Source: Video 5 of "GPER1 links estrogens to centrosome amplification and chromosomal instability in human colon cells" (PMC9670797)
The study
The authors treat human colon cancer cell lines and normal colon epithelial cells with low doses of estrogenic substances (17β-estradiol, bisphenol A or diethylstilbestrol) and test whether these affect centrosomes, cell division and chromosome number, and whether the estrogen receptor GPER1 is involved.

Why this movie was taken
It is one of a set of live recordings used to compare mitosis in cells given solvent (DMSO), an estrogenic substance or the microtubule drug nocodazole. This one shows HCT116 human colorectal cancer cells, growing asynchronously in hormone-stripped medium with 10 nM 17β-estradiol, added about 40 to 45 h before imaging and kept on throughout. The cells were transfected with GFP-tagged histone H2B (green), which marks the chromosomes; spindle and centrosomes are not labelled. Single panel, centred on one cell. Images were taken every 2 min with a 40x objective; this short clip is probably an excerpt of a recording lasting 8 h or more. No clock is printed. Scale bar 5 µm.

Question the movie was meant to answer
How do the chromosomes of an estradiol-treated cell behave as it goes through mitosis, in their arrangement, separation and timing?

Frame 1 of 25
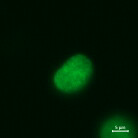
This HCT116 cell has not yet entered visible mitosis. Its H2B-GFP, built into nucleosomes, fills one smooth oval nucleus about 13 by 9 µm, with only faint mottling and no separate threads, so the chromatin is still largely decondensed and the nuclear envelope is probably intact. The cell could be in G2 or on the edge of prophase, since H2B alone cannot tell these apart. A second expressing nucleus lies nearby, out of focus.

In a normal division, CDK1–cyclin B and condensin compact the duplicated chromosomes, the envelope breaks down, and two centrosomes organise a bipolar spindle whose microtubules capture kinetochores. Chromosomes gather at the metaphase plate, and the spindle checkpoint holds back the anaphase-promoting complex until kinetochores are attached. Separase then cuts cohesin, and sister chromatids move to opposite poles.

HCT116 cells are near-diploid with a working checkpoint, so they usually segregate chromosomes fairly accurately. The experiment asks whether two days of 10 nM estradiol disturbs this. Extra centrosomes, for example, can create transient multipolar spindles and faulty attachments, which might appear here as unaligned chromosomes, a delayed anaphase, laggards or more than two chromatin masses. Because spindle and centrosomes are unlabelled, any such cause must be inferred from chromosome behaviour.

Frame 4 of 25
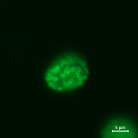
The cell has entered prophase: within three frames, about 6 min at 2 min each, its chromatin has gone from nearly even to coarse, thick strands with dark gaps between them. Slight granularity comes first, then patchiness, and the sharpest change is in the last step. CDK1–cyclin B is probably driving this by activating condensin II, which in other human cells works inside the nucleus before envelope breakdown, folding each duplicated chromosome into a compact rod that can be moved without tangling.

The chromosomes still fill a clear oval, many lying along its rim, so the envelope probably still confines them or has only just given way; H2B cannot settle which. The whole nucleus has shifted and turned slightly, and its upper part has blurred, which would fit the cell rounding up. A curved dark groove near one edge could be a gap between chromosomes or an envelope fold pressed in by microtubules. This early condensation shows no obvious abnormality.

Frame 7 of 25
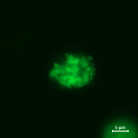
The cell has passed into prometaphase: its chromosomes are no longer held in an oval and are being pulled about individually. Two minutes after the last note they were finer, distinct threads behind a still smooth outline. By the next image the outline had broken into angular clumps, with separate arms jutting out and one thin chromosome lying apart at the edge. So the envelope most likely gave way within that single 2-min step, and was probably still confining the chromosomes in frame 4.

Loss of the lamina lets spindle microtubules reach kinetochores. Dynein and kinesins probably drive the abrupt rearrangement, while condensin I, now able to reach the chromosomes, shortens them further. The stray chromosome is no longer distinct, and the mass is ragged, with a notch on one side. A spindle pole could sit there, but a gap in focus would look the same. No plate has formed, which is normal this early, so multipolarity cannot be judged yet.

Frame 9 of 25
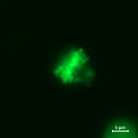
The spindle is now gathering the chromosomes: within 4 min of the ragged prometaphase mass, most lie in one dense bar about 10–11 µm long, the beginnings of a plate. Two minutes earlier they formed a looser central bar flanked by arcs of chromosomes around darker spaces, the larger clearly on one side. Spindle poles could occupy such spaces, as microtubules and chromokinesins push chromosome arms away from them. The notch noted earlier filled in, so it was no fixed landmark.

Congression is incomplete, so this is still prometaphase. A dim, out-of-focus clump remains about 5–6 µm to one side of the bar, joined to one end by faint chromatin around a dark gap. These are probably chromosomes held near or behind a pole, awaiting CENP-E transport or bi-orientation, a route known to delay alignment (PMC9101661). A third arm of a multipolar plate could look similar. This study's DMSO example shows no such clump when its bar forms, whereas its bisphenol A example, described by the authors as transiently multipolar, does; an extra pole is therefore possible, but late congression remains plausible. The bar has also tilted, probably as the spindle turns. Unattached kinetochores on such stragglers would keep the checkpoint active.

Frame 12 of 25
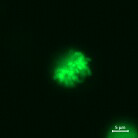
The chromosomes are still in prometaphase, and the bar has not settled into a stable plate. It first sharpened into a compact rod about 4 µm wide, with the straggling clump clearly separate to one side. Over the next 4 min it broadened into a ragged mass about 6 µm across, with single arms projecting.

The spindle has probably rolled, turning an edge-on plate partly toward us; a real loosening by unstable attachments, or a focus change, could look similar. No two masses move apart, so this is not anaphase.

The dark gap beside the bar persisted, became framed by a thin curved arc of chromosomes, then shrank as the stragglers drew nearer the main mass. A spindle pole there, encircled by chromosomes, would fit, and so would a third pole; H2B alone cannot distinguish them. This study's diethylstilbestrol example, described by the authors as transiently multipolar, shows a similar arc beside its bar, so the third-pole reading deserves weight. About 12–14 min after probable envelope breakdown, this alignment is untidier than in the study's DMSO example, whose chromosomes already form a narrow bar at that stage, but one cell cannot set the normal range. The checkpoint is presumably still active.

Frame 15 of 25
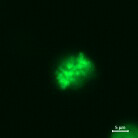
The spindle is still working its chromosomes toward alignment and anaphase has not begun. Over these 6 min the mass first stayed broad and fuzzy, with a thin arm sticking out at one end. It then drew into a lumpy bar about 12 µm long and 5–6 µm wide, with arms still projecting at its ends. Kinetochore motors and microtubule turnover are probably centring chromosomes while Aurora B releases faulty attachments, but a plate rolling back toward edge-on could narrow it in the same way.

The arc around the dark gap opened within 2 min, and the gap is now lost in dim haze along that flank. The stragglers may have joined the bar or moved out of focus, since the haze could be chromosomes at another depth. No distinct third arm remains: if an extra pole was present earlier, it may since have merged with another, but a bipolar spindle throughout would look the same. At roughly 18–20 min after probable envelope breakdown, the cell is not clearly delayed, and the lack of sister separation fits a checkpoint still restraining the anaphase-promoting complex.

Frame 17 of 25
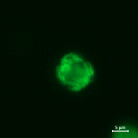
The cell has most likely just entered anaphase. The bar first became more compact, about 10–11 by 6 µm, its projecting arms drawn in. Two minutes later it was replaced by a rosette about 11 by 10 µm across whose chromatin is brightest in two opposite crescents, about 7 µm apart, with a dimmer centre between them. The crescents lie on either side of where the bar ran, along the axis a bipolar spindle would take, so sister chromatids have probably begun moving poleward while their arms trail behind and close the outline into a ring. The checkpoint has presumably been satisfied, freeing separase to cut cohesin.

The ring therefore need not mean that the plate turned to face us, although tilt may add to it. This study's DMSO example also passes through such a ring for a single image before its sets are clearly apart, so the shape itself is no sign of a multipolar or monopolar spindle. The rim is uneven, with overlapping arcs on one side and a small dark pocket near its edge, which probably reflect trailing arms at different depths.

Anaphase onset thus falls about 20–24 min after probable envelope breakdown, against roughly 16–20 min in the DMSO example, so the checkpoint has not imposed an obvious delay.

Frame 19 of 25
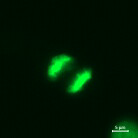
The cell is in anaphase, pulling its chromosomes into two sets of similar size. Within one 2-min step the rosette opened into two clearly separate arcs with centres about 7 µm apart, some with arms trailing inward; because its brightest sides were already nearly that far apart, this step mostly drew in the trailing arms. By the next image the centres were about 8 µm apart, each set had packed into a denser bar 8–9 µm long and the gap had largely cleared. Shortening kinetochore fibres and spindle elongation probably moved the chromatids, while condensin I, which in other human cells binds in a second wave at anaphase (PMC6028534), may help compact the arms.

Two sets with nearly equal H2B signal argue for a bipolar division, though an earlier transient multipolar spindle remains possible. One set's hooked end and the faint haze on its inner side could be trailing arms or an out-of-focus laggard; no distinct bridge is visible.

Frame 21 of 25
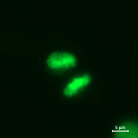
The cell is passing from late anaphase toward telophase, with its two chromosome sets now moving apart only slowly. Their centres drift from about 8.0 to 8.3 µm apart over 4 min, far slower than the initial split, though any tilt of the spindle out of the image plane would hide part of the movement. Kinetochore-driven movement is probably ending, leaving midzone sliding and cortical pulling to add the rest. The line joining the sets swings by about 20°, and they are no longer parallel, as if each daughter half is turning separately. A closing cleavage furrow could allow this, but H2B cannot show it.

One set has broadened into a dimmer, mottled oval about 8–9 by 5 µm, while its sister remains a compact bar. Sisters usually decondense together, so the broad set has more likely tilted toward us, though early decondensation could contribute. The haze on its inner side persists without separating, which favours out-of-focus chromatin of that set over a discrete laggard. No bridge or third mass is visible, further supporting a bipolar outcome, although gain or loss of a single chromosome could go unseen.

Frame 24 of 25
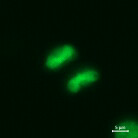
The cell is in telophase, with each chromosome set consolidating into one smooth mass, the future daughter nucleus. Their centres creep from about 8.3 to 9.2 µm apart over 6 min, so the halves are still separating, but slowly. The broad, mottled oval narrows and turns back into a bar, roughly parallel to its sister; this supports tilt, rather than early decondensation, as the reason it looked broad.

The sister set has bent into a kidney shape, its hollow facing away from its partner, where the spindle pole should lie. Telophase chromatin often curves around its centrosome like this, and sets in this study's DMSO example also bow at this stage, though an uneven, lobed nucleus is also possible. Both sets now look smoother, and the once brightest bar has dimmed, which fits falling CDK1 activity, BAF-assisted envelope reassembly and the start of decondensation, though focus may contribute.

The inner haze has faded without leaving a separate body, weakening the laggard reading further. About 14–16 min after anaphase onset, no bridge or micronucleus is visible.

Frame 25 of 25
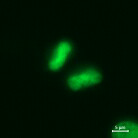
The two chromosome sets are still edging apart while turning with their daughter halves, as in late telophase. Their centres go from about 9.2 to 9.8 µm apart in these 2 min, a larger step than any since the first minutes of anaphase, and they swing in opposite directions, from nearly parallel to roughly 45° apart. The daughters are probably pivoting about the narrow link left by the furrow, as other cultured cells do when they respread, and respreading could also push them apart; neither furrow nor midbody is labelled.

The kidney-shaped set has broadened, grown mottled and mostly lost its hollow, so a permanently lobed nucleus is less likely. Nuclear expansion or tilt could do this. Because its sister has become narrower and brighter, viewing angle matters, and my earlier reading of dimming as decondensation is less secure.

This cell condensed, aligned untidily but reached anaphase without an obvious delay, and divided into two sets with no visible bridge, persistent laggard or micronucleus. An early multipolar spindle or single-chromosome error remains possible, and one cell cannot show whether estradiol alters their frequency.

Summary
Mitosis compacts duplicated chromosomes, attaches them to spindle microtubules and separates the sisters into two nuclei. H2B-GFP shows only the chromatin; spindle and checkpoint activity are inferred.

At 0 min this HCT116 nucleus was smooth and decondensed. By 6 min prophase condensation had folded the chromatin into coarse strands, and the envelope probably broke down at about 8–10 min, when the oval outline broke up. By 16 min most chromosomes formed a bar, but a clump lay to one side beside a dark gap. Congression continued until about 28 min, with the mass loosening or rolling before narrowing again. A compact bar at 30 min became a rosette at 32 min, whose two bright crescents about 7 µm apart mark early anaphase. Onset was thus about 20–24 min after probable envelope breakdown. Two sets were clear by 34 min, packed into bars, crept from about 8 to nearly 10 µm apart, and smoothed into telophase masses that swung relative to each other by 48 min.

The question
The movie answers this partly. This estradiol-treated cell congressed untidily: frames 9 and 10 show chromosomes outside the main bar, and in frame 15 arms and haze still surround it. The study's DMSO example formed a narrow bar with no detached clump. The cell nevertheless entered anaphase between frames 16 and 17 without an obvious delay (about 16–20 min from breakdown in the DMSO example) and formed two sets of similar size (frames 18–25), with no resolved bridge, persistent laggard or micronucleus. The inner haze seen at frame 21 faded, so a brief laggard is unlikely but not excluded.

The movie cannot show whether the early misalignment exceeds the normal range, whether the spindle was briefly multipolar, whether each daughter received exactly the right chromosomes, or whether estradiol or GPER1 played any part. Those need spindle labels, chromosome counts and many cells beside DMSO controls.

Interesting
1. Chromosomes curved around a dark gap beside the bar (frames 9–12), and the arc later opened. A spindle pole could have cleared this space, either a normal pole seen obliquely or an extra one that later clustered. The study's bisphenol A and diethylstilbestrol examples, described as transiently multipolar, show a similar clump or arc, and the DMSO example does not. Confidence in an extra pole is low to moderate. Imaging labelled centrin and tubulin in three dimensions, with HSET/KIFC1 inhibited to block clustering, would test it.

2. Anaphase began within about 2–4 min of a still ragged bar (frame 15), whereas the DMSO example held a narrow bar for about 10 min first. The last kinetochores may have attached just before the checkpoint was satisfied, or a tilted view may have hidden an earlier plate. Confidence is low to moderate. Following Mad2 at kinetochores and cyclin B1 loss, with labelled centromeres, would separate these.

3. The telophase masses swung from nearly parallel to about 45° apart in the last 2 min while still moving apart. The swing is clear; its cause is less so. Daughters may pivot about the midbody as they respread, or cortical pulling may turn each nucleus. Labelling membrane, actin and midbody, then disrupting adhesion or dynein, could distinguish them.

